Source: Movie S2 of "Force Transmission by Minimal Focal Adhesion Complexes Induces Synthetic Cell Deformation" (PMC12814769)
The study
The authors work without living cells. They add purified focal adhesion proteins to artificial lipid membranes, either flat supported bilayers or giant unilamellar vesicles (GUVs), then add actin and, in some experiments, nonmuscle myosin IIa, to test what such a minimal set of proteins can do.

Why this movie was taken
It is the GUV (three-dimensional) version of the actin experiment. The membrane contains PIP2 and carries integrin β1 tails; it was incubated with kindlin-2 and talin-1, then with paxillin, FAK, zyxin and VASP, before G-actin in polymerization mixture was added. Myosin is a later step, not part of this experiment. Four panels, left to right: greyscale, probably labelled β1 tails (not labelled in the frames); magenta, paxillin, marking the protein complexes; yellow, actin; and a magenta/yellow merge. The paper's matching images are z-projections of fluorescence stacks. Printed clock 0 to 20 min; 5 frames, about 4 distinct. Scale bar 10 µm.

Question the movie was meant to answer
Where on the vesicle does actin signal appear over time, and how does it relate to the paxillin-marked complexes?

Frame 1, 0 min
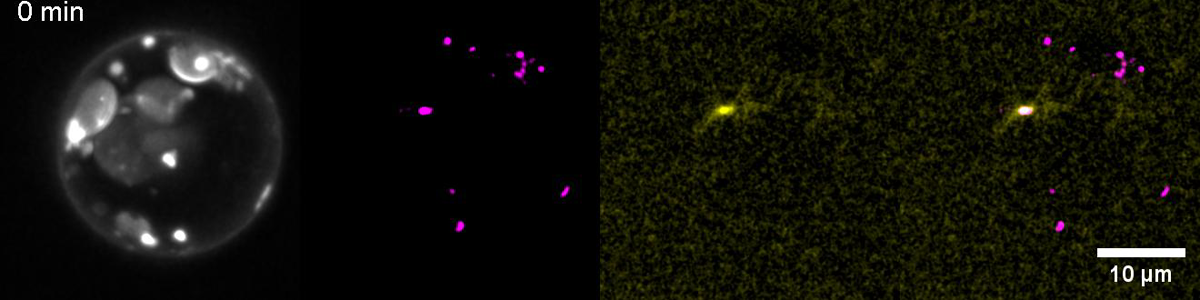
This is a cell-free model of an adhesion site: a giant vesicle about 25 µm across, whose PIP2-containing membrane carries integrin β1 tails, presumably facing the added proteins outside. In living cells, talin and kindlin bind these tails, with PIP2 helping to recruit and activate talin. Kindlin-2 binds paxillin directly, and paxillin brings in FAK [PMC4749545]; talin links the assembly to actin, and zyxin brings in VASP, which elongates filaments processively and bundles them [PMC11009352]. The experiment asks whether these proteins alone can direct where actin gathers on a curved, free-standing membrane, without myosin.

The complexes have already assembled before any widespread actin signal: paxillin is concentrated in roughly ten discrete clusters. A sparser coat between them cannot be excluded, because the paxillin display is clipped to black. The isolated upper cluster and the one at the rim coincide with bright spots in the probable β1-tail channel, and the upper group lies on bright membrane-like material. A lower cluster has no such match, and other bright β1-channel spots lack paxillin, so tails and paxillin are not concentrated in the same places everywhere.

Actin is strongly concentrated at just one paxillin cluster, with faint streaks extending from it; elsewhere it is near background. That cluster may have nucleated or captured filaments early, but a pre-formed actin aggregate or bundle sticking there is also possible. Because the image is probably a projection, overlap alone does not prove contact.

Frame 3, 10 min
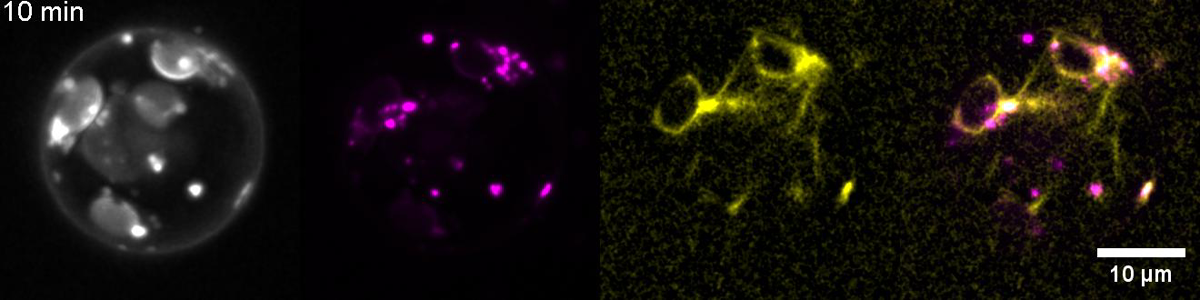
Actin has spread from one hotspot to a network centred on paxillin clusters, which fits polymerization from the added G-actin with local capture and bundling. The hubs rise in sequence: at 5 min the first has lengthened, while weaker actin reaches the upper group and only a short streak marks the rim cluster. By 10 min the upper group is a second strong hub and the rim cluster is clearly actin-rich. A thin bundle runs from the first hub to a paxillin spot beside the upper small vesicle, and fainter strands extend from the upper group. A pre-formed aggregate alone no longer explains the pattern. VASP probably promotes elongation and bundling, but the movie cannot separate its role from filament anchoring by talin.

Actin also rings the two small vesicles beside the hubs, whose membranes carry weak paxillin, and a short actin patch has formed beside the lower small vesicle, near but not on a paxillin spot. Recruitment is uneven: the isolated upper spot and a small lower one still lack an actin focus.

One lower cluster probably moves. Its 0 min spot is gone at 5 min, when a similar one lies about 9 µm away; this shifts about 3 µm more by 10 min, where it has a weak actin focus, and a bright β1-channel spot has made a comparable move. A new paxillin cluster also appears beside the first hub by 5 min, so clusters were still arriving or rearranging. The broader paxillin glow at 10 min partly reflects a less clipped display.

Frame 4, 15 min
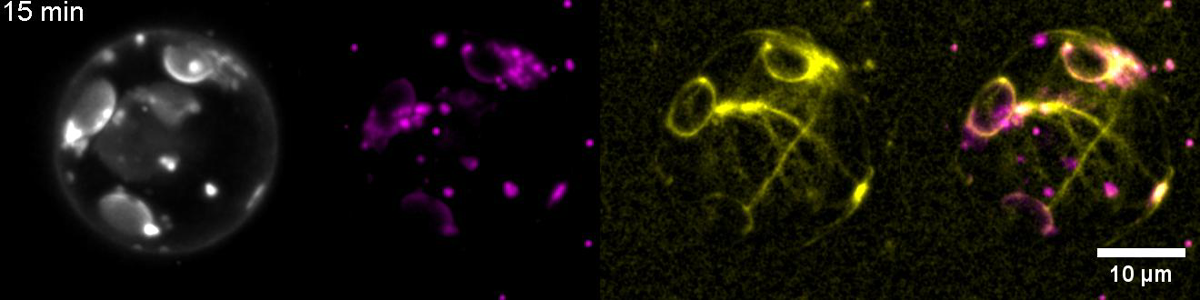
Actin has shifted from hub-centred patches to a vesicle-spanning network. A thick bundle leaves the first hub and arches across the vesicle, crossing a long strand that runs from near the upper hub to the lower small vesicle. At 10 min that path held only a strand below the upper hub and a separate patch beside the lower vesicle, so the strand may have formed as two segments grew together. The rim cluster now has actin tails following the membrane, and weak actin outlines part of the vesicle edge. Continued elongation, with VASP probably helping to align and bundle filaments, would explain this. Bundle curvature suggests the membrane guides them, though a projection cannot prove contact along their length. The earlier thin link from the first hub persists faintly, now as the edge of a diffuse actin sheet.

Paxillin clusters are still arriving or rearranging: one bright spot now sits within the thick bundle and another just beside it, where there was little paxillin at 10 min, and several spots appear outside the vesicle, some with weak actin. Those outside suggest that complexes also form or drift in the surrounding solution. Paxillin still does not guarantee actin: the lower vesicle's crescent has only a thin actin line, and several isolated spots have little. The large vesicle stays round, so this myosin-free network causes no obvious deformation.

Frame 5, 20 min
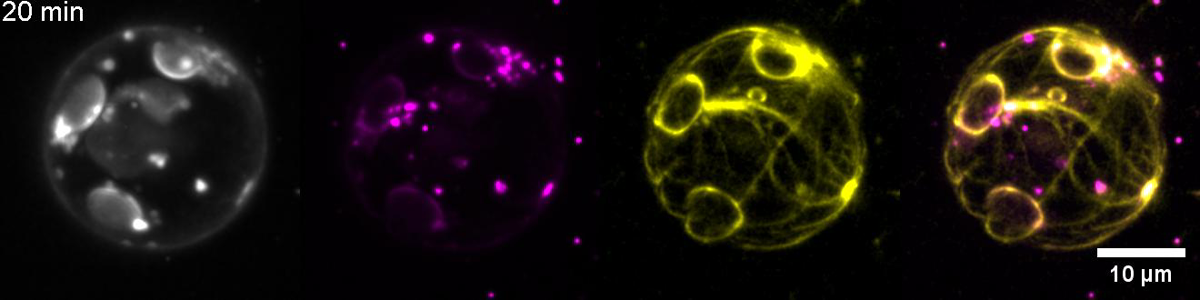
Actin now forms a cortex-like shell around the vesicle, with curved bundles hugging the rim and finer strands crossing its face. Continued polymerization plus capture on the membrane probably drives this. The actin around the rim, faint at 15 min, now stands well clear of background along most of the circumference; a changed display may alter the apparent amount but not the new arrangement of strands. The long, nearly straight strand is now kinked where it meets a curved branch, below its junction with the arching bundle, so the network is still rearranging without myosin, perhaps as VASP zips neighbouring filaments together or growing filaments bend.

The three early paxillin-rich hubs remain among the strongest actin sites. The thin actin line on the lower small vesicle has become a complete ring, so its membrane was late rather than unable to recruit filaments. A new actin ring about 2 µm across beside the arch probably coats a tiny vesicle, though a closed bundle is possible.

The lower-right paxillin cluster carries a small actin focus, much weaker than the hubs, and several other isolated spots have none. Many strands run between clusters, but a weak paxillin signal also follows the vesicle rim, as it already did at 10 min, before the actin shell. If this is not spill-over from another channel, sparse complexes across the membrane could help hold the later shell, so clusters favour early actin accumulation without being the only possible attachment sites. The vesicle remains round.

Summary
Integrin β1 tails on a PIP2-containing vesicle assemble complexes that include paxillin, and these complexes become favoured sites for actin. VASP probably elongates and bundles the filaments and talin may anchor them, but neither is imaged; elsewhere neither talin-2 nor vinculin alone recruited actin to membranes [PMC7384861], and vinculin is not listed here. At 0 min paxillin already sits in discrete clusters, and strong actin appears at only one. Actin reaches the upper group and, weakly, a rim cluster by 5 min; by 10 min both are hubs, strands extend from the upper one, and actin rings two small vesicles nearby. By 15 min a thick bundle leaves the first hub and arches across the vesicle, meeting a long strand, actin tails follow the membrane from the rim cluster, and new paxillin spots appear on and off the vesicle. By 20 min curved bundles and fine strands form a cortex-like network around the vesicle, the lower small vesicle's actin ring is complete, and the hubs remain among the strongest sites. The large vesicle stays round; in a companion movie a similar vesicle folds after myosin is added, so the network alone does not visibly deform it.

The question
Actin appears first at paxillin-marked clusters, then extends from them as bundles and finally spreads over most of the vesicle surface. The 0 to 10 min frames best show the early association, and the 15 and 20 min frames show the spread. The relationship is selective: several paxillin clusters stay actin-poor, and many later strands run between clusters, where only weak paxillin, if any, follows the membrane. The movie therefore answers the question partly: where and when is clear, but whether the clusters nucleate filaments, capture them or gather bundles is not. In the companion flat-bilayer movie, filaments grow out of one actin-rich cluster while others appear away from clusters, so both outgrowth and capture are plausible here. The frames are minutes apart and probably projected, display varies, the β1 panel at 5 min repeats the 0 min image, and there is no control without paxillin or the other proteins.

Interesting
1. Paxillin clusters differ in actin recruitment: the isolated upper spot and a small lower one gain no clear focus of their own, and the larger lower-right cluster gains only a weak one. That cluster had probably moved about 9 µm between 0 and 5 min, so it may have been poorly tethered; the others may lack active talin or VASP, or be aggregates. The difference is clear, the cause unknown and the cluster's identity inferred; faster imaging with labelled talin and VASP would test it.

2. The long strand, nearly straight at 15 min, is kinked below its junction with the arching bundle at 20 min. VASP crosslinking might zip filaments together, or growth against anchored ends might buckle them. I am moderately sure of the change, but vesicle rotation could contribute. Faster 3D imaging, with VASP omitted or replaced by a mutant that cannot bundle, would help.

3. The small vesicles gain actin rings at different times: two by 10 min, the lower one only partly at 15 min and fully at 20 min, although weak paxillin is on it by 10 min. If proteins were added only outside, these membranes are probably exposed to the outer solution rather than sealed within the lumen, and the delay may reflect sparse complexes or distance from hubs. The timing is clear, the cause speculative; optical sections and a membrane-impermeant dye would test access.

